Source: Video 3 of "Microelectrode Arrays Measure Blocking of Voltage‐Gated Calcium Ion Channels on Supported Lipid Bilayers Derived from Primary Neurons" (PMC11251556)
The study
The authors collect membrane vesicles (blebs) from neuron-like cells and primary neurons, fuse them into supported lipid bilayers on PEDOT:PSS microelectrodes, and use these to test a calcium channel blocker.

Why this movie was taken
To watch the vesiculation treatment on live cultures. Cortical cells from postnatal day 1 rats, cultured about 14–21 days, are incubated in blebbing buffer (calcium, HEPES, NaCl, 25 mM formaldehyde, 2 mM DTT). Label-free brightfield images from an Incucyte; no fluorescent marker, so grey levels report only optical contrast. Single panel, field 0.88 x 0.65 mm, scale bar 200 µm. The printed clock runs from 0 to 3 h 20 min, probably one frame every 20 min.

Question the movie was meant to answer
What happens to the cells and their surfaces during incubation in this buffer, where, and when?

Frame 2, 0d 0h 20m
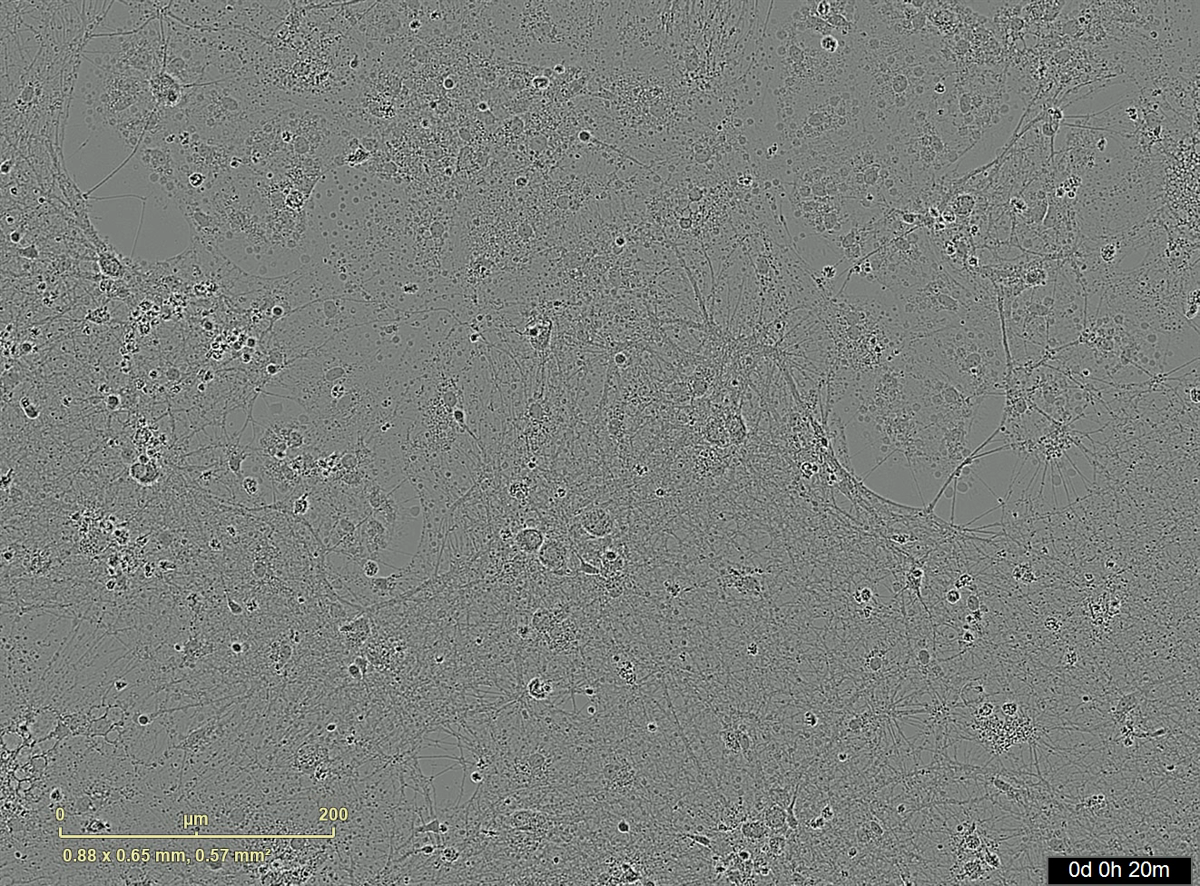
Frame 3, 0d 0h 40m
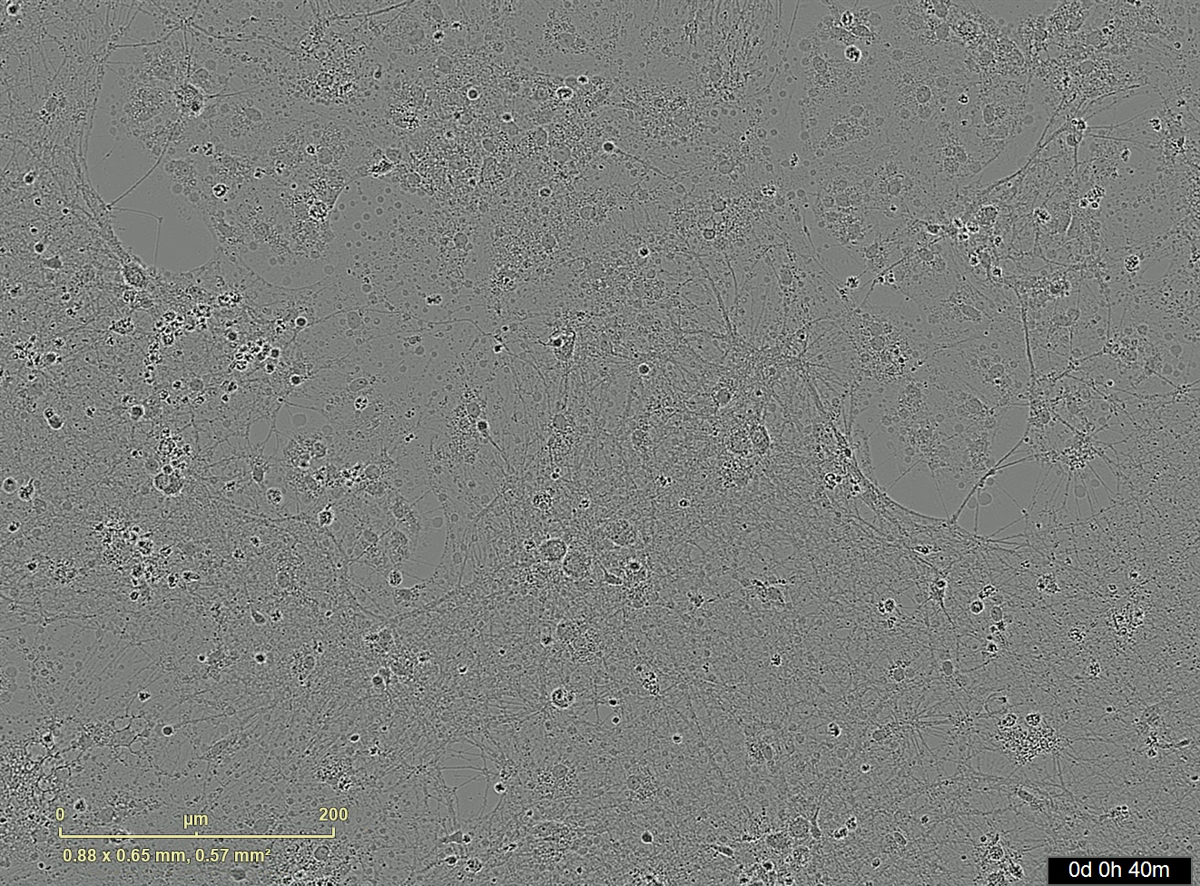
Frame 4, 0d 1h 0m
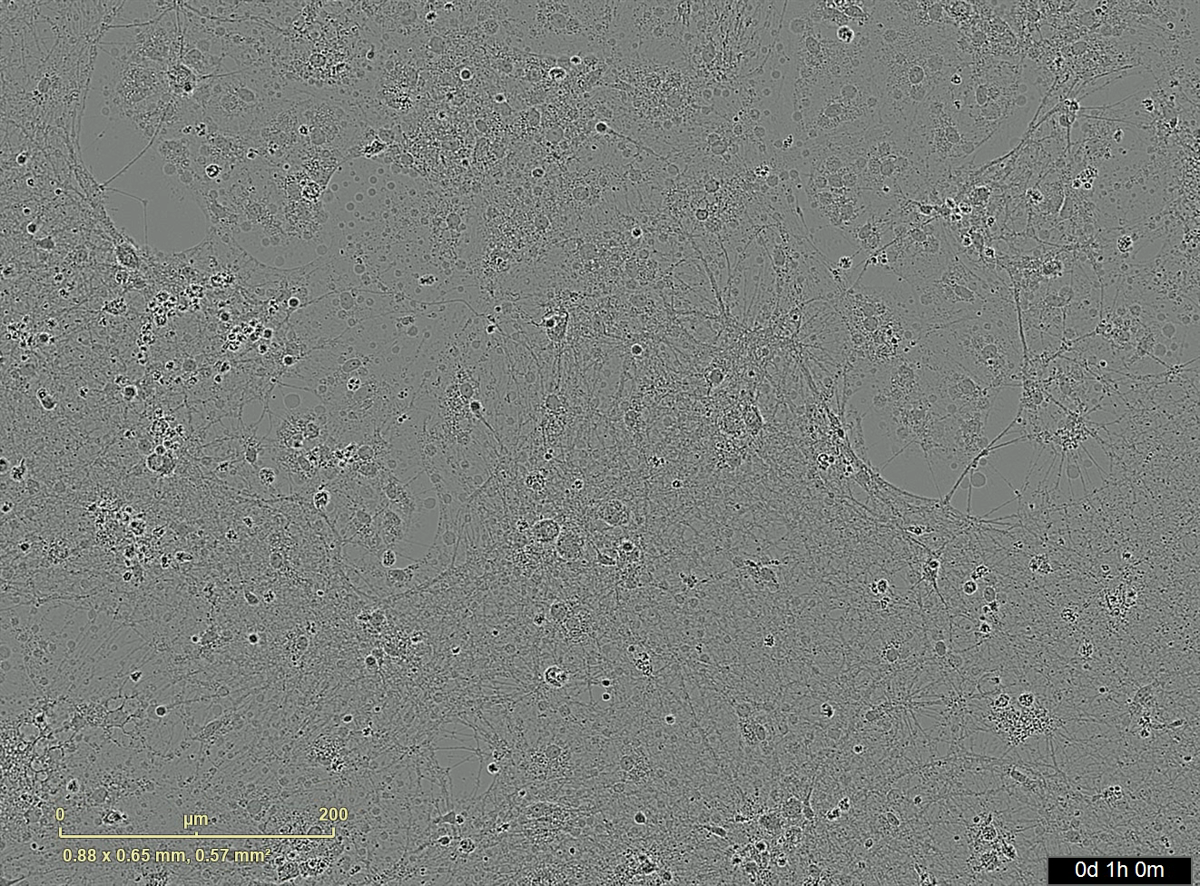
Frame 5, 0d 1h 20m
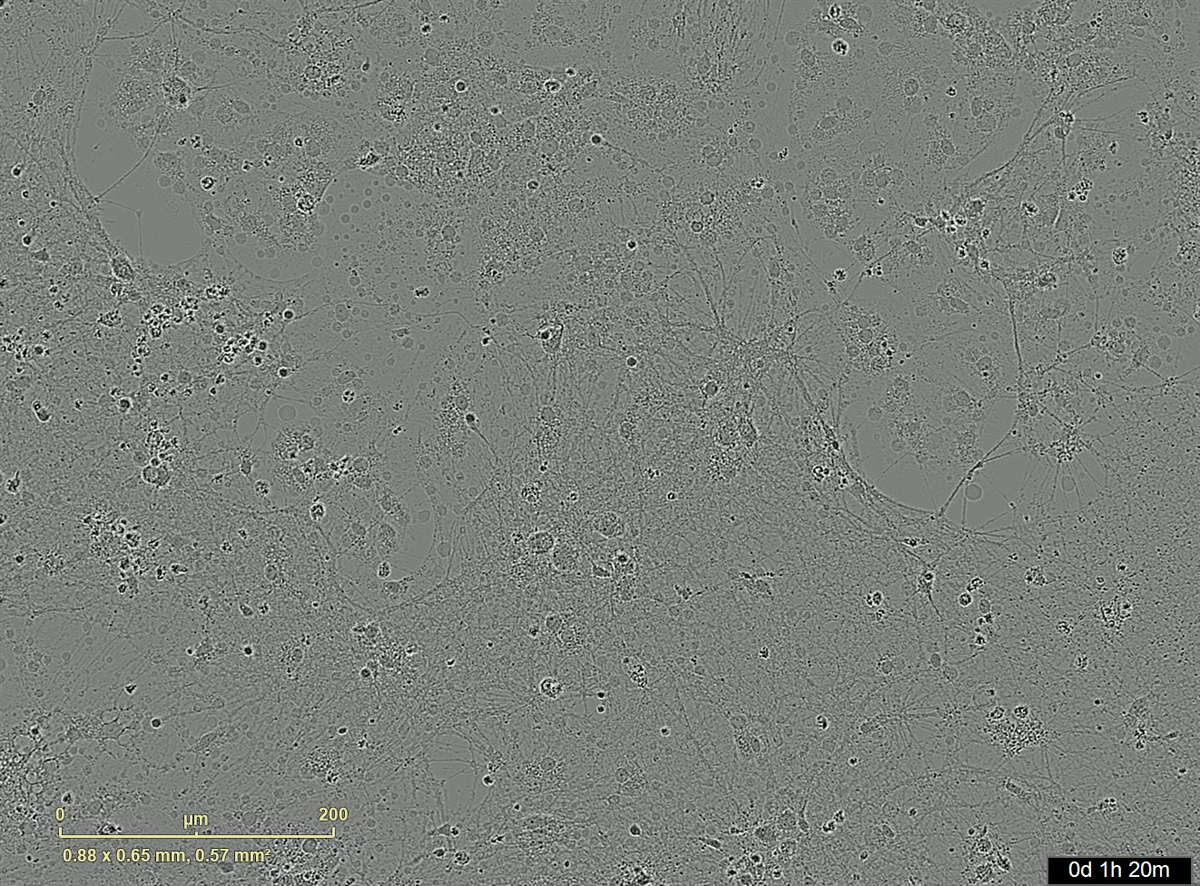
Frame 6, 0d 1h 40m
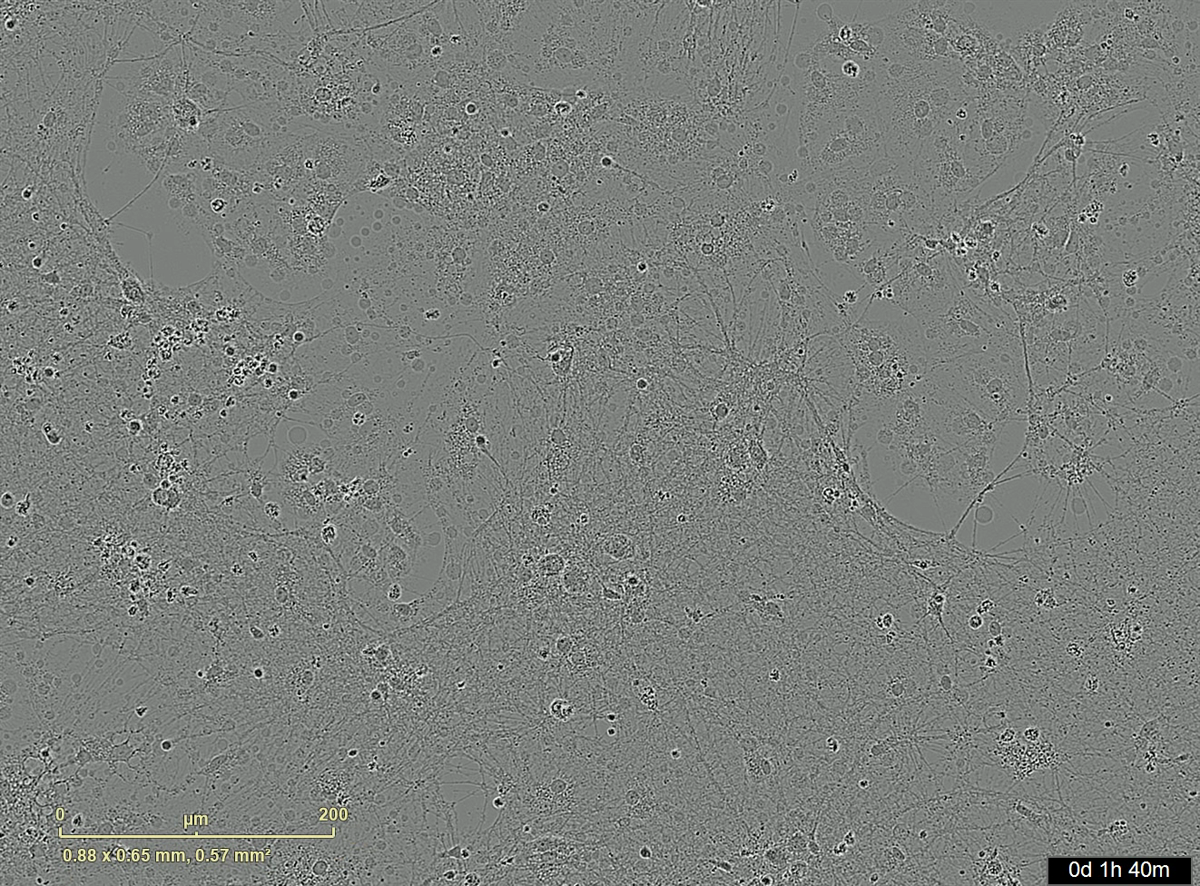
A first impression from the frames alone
Relatively isolated spheres keep growing without visible small neighbours to consume. Seen: the loop sphere doubles from about 8 to 16 µm without moving, with little around it that resembles a bleb supply; the bundle sphere goes from about 7 to 16 µm. Inference from geometry: if the loop sphere is round, its area rises about fourfold and its volume about eightfold. Established: a sealed lipid membrane stretches only a few percent before rupture, so osmotic swelling of a closed, taut vesicle cannot explain this. A hidden supply is needed: an open neck to a thin process or lamella, membrane folds, or internal membrane added by fusion. If the parent is a neurite, this would be neuronal membrane. This is distinct from exchange between visible neighbours.

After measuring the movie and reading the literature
One lone membrane bleb grows for three hours
In cortical cultures treated to shed membrane, one bubble in an open gap doubled in width over three hours with almost nothing visible nearby to absorb, while seven other growing bubbles did have small neighbours that vanished; the extra membrane probably comes through a still-open connection to a parent cell, which was not seen.

Cells in vesiculation buffer push out round blebs of plasma membrane. The claim was that two relatively isolated blebs keep growing with nothing nearby to consume, and so need a hidden membrane supply. The decisive tests, seeing a neck, a parent and the bleb's height, cannot be made in this unlabelled single-plane movie.

Growth is real. After removing stage jumps, the bleb in a clear pocket, which I take to be the 'loop sphere', grows from 7.7 to 16.5 µm and the bundle bleb from 7.3 to 15.8 µm between 20 min and 3 h 20 min, both in place. Neither is there at time zero. Other edge definitions also grow, by less for some, and most fixed debris does not follow. If both are spheres, area rises about 4.6-fold. Area gain looks near linear, but volume fits as well and the rate falls somewhat.

Isolation is the exception. Of eight growing blebs examined, only the pocket bleb (1 of 8) has no lasting resolved bleb within 20 µm; the other seven have small neighbours early that mostly disappear. The pocket bleb's one neighbour, about 23 µm away, could supply at most a quarter of the area. The bundle bleb has three, and its largest early step matches the loss of the touching one, though it gains a further 60% in area once they are gone. For it, 'no visible small neighbours' is wrong.

The supply argument is reasonable: bilayers stretch only about 4%. But nothing shows these are sealed. The simplest reading, about 75% for the pocket bleb, is an ordinary bleb still open to a parent. A fine fibre crosses its site before it forms; neither neck nor parent is resolved, so neuronal origin is untested. Merging, or draining of small blebs through a shared parent, is probably also common in this field.

In the SH-SY5Y movie two blebs grow in place to about 16 µm and nearly stop, while one on a thin neurite hardly grows, so supply is limited and varies. No such growth was seen in a small sample of the movie without buffer.

The source paper appears to show the bundle bleb itself, with its neighbours vanishing, in Figure 6d, and says blebs enlarge, without curves or membrane source. The nearest paper opened reports single blebs growing without fusion in silver-treated glioma cells. What is left as new is one measured cortical bleb. A membrane dye with z-stacks, and bleaching of single blebs, would show whether necks stay open.

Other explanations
1. Merging with, or draining of, visible neighbours. Common here: 7 of 8 growing blebs had small blebs nearby that mostly disappeared. For B partial: upper-bound neighbour areas could cover up to about two thirds of the gain, volume at most about a quarter. For A at most about 25% of area. As full explanation: A about 3%, B about 15%.
2. Transfer through a shared parent, small blebs draining into large. Fits the shrinking neighbours with no visible contact; it is a form of the open-neck reading; about 45% as a major contributor overall.
3. Feeding by unresolved vesicles. Not excluded; about 10%.
4. Sealed vesicle with folded excess membrane that swells. No folds seen, brightfield cannot exclude it; about 7%.
5. Flattening at fixed area. Widens a sphere at most about 1.41-fold; 2.1-fold is seen (1.6-fold by A's halo measure, 1.9-fold by A's rim). Partial flattening could cut the true area gain to about 2.3-fold. Sole cause about 3%.
6. Focus or tracking artefact: unlikely, from registration, frame-1 nulls and most debris controls; about 1%.

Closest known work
Nearest: PMC6733836 (opened, passages): silver, a sulfhydryl reagent, on U251 glioma cells; most blebs tend to fuse, some single blebs grow without fusion to about 200 µm2 in 45 min, described as constant growth rate, with Na+ and water entry; refers to a neck. Same kind of event. Left as new: only the case, a cortical culture in formaldehyde/DTT over 3 h, with one isolated bleb measured.
PMC11251556 (source, opened in part): same movie and bundle bleb; growth shown and stated, no curve or membrane source.
PMC8371123 (opened, passages): about 4% stretch limit; unfolding, exocytosis or reservoirs supply area. Same argument, different cells and trigger.
PMC12338662 and PMC6750080 (opened, passages): blebbing or giant vesicles by other triggers; less close.
PMC13213987 and PMC5709380 (abstract only): bleb-base invaginations; bleb expansion model.

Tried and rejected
A check (slower circle fit) returned no output; redone in a check. Automatic bleb counting gave 63 hits in frame 1, before blebs appear, and missed most large faint blebs, so its totals are not used. B's left-neighbour fit jumps to 8.8 µm in frame 4, probably on B's edge or the neurite; used only as an upper bound. One clear-background null spot (220,230) gave strong edges in both frame 1 and frame 11 (6.5 and 8.6), because of an object there, so edge strength alone does not prove a bleb. Sphere C (886,416) by the large loop was considered as the 'loop' sphere (5.5 to 13.6 µm) but starts among small blebs. Two other candidate fits in a check failed, as did several in Video 2. My earlier idea of a constant supply rate of about 200 µm2/h is withdrawn: volume fits as well and the rate falls. Frame 12 repeats frame 11.

